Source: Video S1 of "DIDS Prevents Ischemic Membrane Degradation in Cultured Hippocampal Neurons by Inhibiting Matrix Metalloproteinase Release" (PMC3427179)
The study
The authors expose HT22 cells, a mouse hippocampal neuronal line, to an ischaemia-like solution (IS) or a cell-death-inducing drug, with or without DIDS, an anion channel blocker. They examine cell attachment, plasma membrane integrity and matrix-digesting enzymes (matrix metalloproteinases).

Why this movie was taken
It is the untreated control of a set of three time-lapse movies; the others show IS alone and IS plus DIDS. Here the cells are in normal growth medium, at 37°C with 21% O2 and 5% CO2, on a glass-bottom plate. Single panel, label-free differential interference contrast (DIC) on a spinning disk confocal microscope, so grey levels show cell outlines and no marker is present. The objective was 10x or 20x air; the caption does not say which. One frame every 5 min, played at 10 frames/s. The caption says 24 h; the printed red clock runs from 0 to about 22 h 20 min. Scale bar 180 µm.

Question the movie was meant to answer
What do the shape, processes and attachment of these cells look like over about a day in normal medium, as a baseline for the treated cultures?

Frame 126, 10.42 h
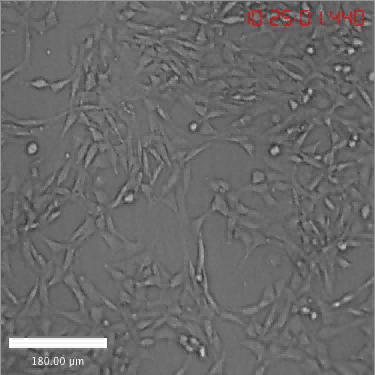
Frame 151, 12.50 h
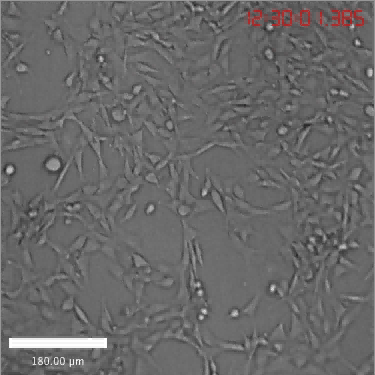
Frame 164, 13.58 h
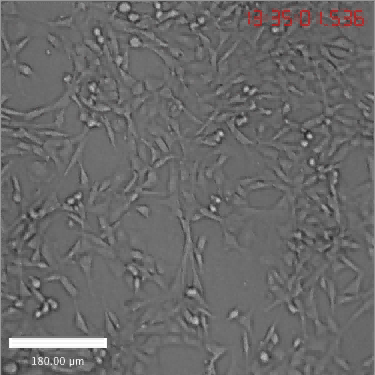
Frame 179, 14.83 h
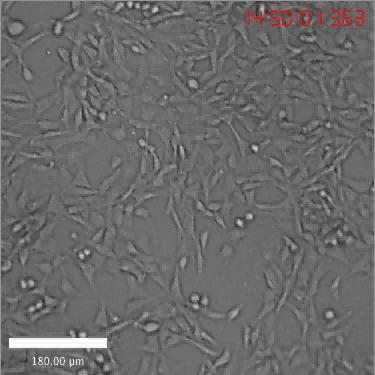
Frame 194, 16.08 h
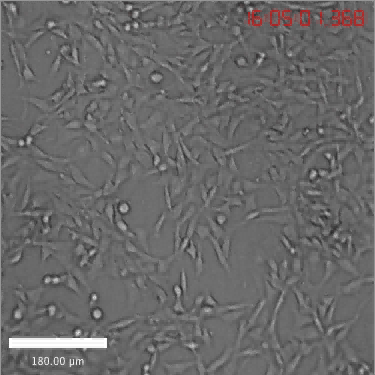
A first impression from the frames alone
Very large cell attempts a multipolar division and survives as two unequal cells. Seen: a cell rounds to about 24 µm, against 14-18 µm for ordinary spheres. It pinches into about four lobes near 12.66 h, is reduced to one large and one smaller body by 12.83 h, and both spread by about 13.25 h, the larger as a broad, faint disc. Established: extra centrosomes can build multipolar spindles, and furrows can regress. Inference: a polyploid cell lost part of its cleavage and made a viable, probably multinucleate product. It is notable because lobing and re-merging look like blebbing death, yet both products regained attachment within an hour, and because this is an untreated control.

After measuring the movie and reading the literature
Giant cell divides into lobes, leaving two cells
In an untreated dish of mouse neuronal cells, one unusually large flat cell rounds up, shows at least three lobes for five to ten minutes, and settles as one large and one small cell; it may have tried to divide more than two ways, but an uneven two-way division with temporary bulges fits almost as well.

What cannot be tested comes first: the movie has no DNA, spindle or membrane marker, so polyploidy, extra spindle poles and a multinucleate product remain inferences.

The event itself is real, in one cell. In the left opening of the untreated control, a broad flat cell, nearly invisible until frame 142, pulls in and becomes a smooth sphere by 145. It measures about 22 µm, against a median of 13.2 and a maximum of 16.5 µm in 135 ordinary divisions of the same movie; by cubed diameter it holds about four and a half times the usual volume. A main furrow appears at 152. At 153 there are three lobes and a fourth spot that may be an attached particle; at 154 the lower side is one round body while the upper is still lobed; by 155 there is one large and one small body. Both flatten. The large one stays as a faint patch to about frame 180, the small one is lost after about 161.

Of three cells above 17 µm in this movie, one was lobed by eye and by measurement, one by eye only, and one divided cleanly in two. None of 135 ordinary divisions gave more than two brightness peaks, against three in the target, and three remain when it is shrunk to ordinary size. Several results weaken this. The controls were chosen because they ended in two bodies. The counter also finds two peaks in the target while it is still round. The shrink test was more generous than the control count. Rounding time does not separate the target from slow ordinary cells.

The favoured reading, at about even odds, is multipolar mitosis of a polyploid or multinucleate cell, with some furrows regressing or sisters re-fusing. The chief rival, only slightly less likely, is an unequal two-way division with large passing blebs; the single main furrow and the brevity of the lobing fit it well. Death, two touching cells and artefact are unlikely. One treated movie of two shows a giant cell with irregular furrows, which is suggestive only.

The source paper does not discuss division in this movie, and the figures opened, 1 to 3, do not show it. The biology is known: in fibre-treated human cells, time-lapse caught a three-way division whose products fused to give two daughters. What is left is one possible example in untreated HT22 cells, and a caution, from this one cell, that lobing need not mean death.

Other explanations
(1) Unequal two-way division of a giant cell with large transient surface blebs: about 42%. For: single main furrow at 152, extra lobes gone within 5-10 min, two products, no missing volume. Against: no such lobing in 0 of 135 controls (selected, smaller cells) or in the 17.7 µm cell. (2) Two cells already touching: about 3%. One outline retracts into one smooth sphere. (3) Apoptotic blebbing: about 3%. Both bodies re-spread. (4) Artefact: about 2%. No drift or splice; neighbours unaffected.

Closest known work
Nearest, PMC4891019 (passages and Fig. 3 legend read, figure not viewed): chrysotile-treated RPE-1 and LC-HK2. Fig. 3F: a multinucleated cell entered multipolar mitosis, divided into 3 and fused to give 2 daughters. Same sequence as proposed here; differs in cell type and fibre treatment. Left as new: one possible example in untreated HT22, without markers. PMC6721694 (passages read): multipolar division of polyploid cells, including spontaneous ones in unheated controls. PMC3208627 (passages read): multipolar mitosis of induced tetraploid mouse 3T3 and MEF cells, more without normal p53. PMC2289843 (passages read): 1% multipolar mitoses in HEK293. PMC9957731 (passages read): unequal and restitution divisions of polyploid giant cancer cells. Two HT22 searches returned no HT22 paper on this.

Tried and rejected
Rounding time as evidence for a mitotic delay: rejected, control tracks reach 12 frames. Small bodies near x200 y225, frames 264-269, as a multipolar division: separate neighbouring divisions. Pair at x206 y198, frames 250-260: ordinary division. Ring figure at x76 y150, frame 205: cells crawling over a faint flat cell. Peak counting as stand-alone proof of lobes: rejected, it overcounts in large bodies. Automatic size search in S2 and S3: uninformative because of contrast. Two scripts returned nothing usable.

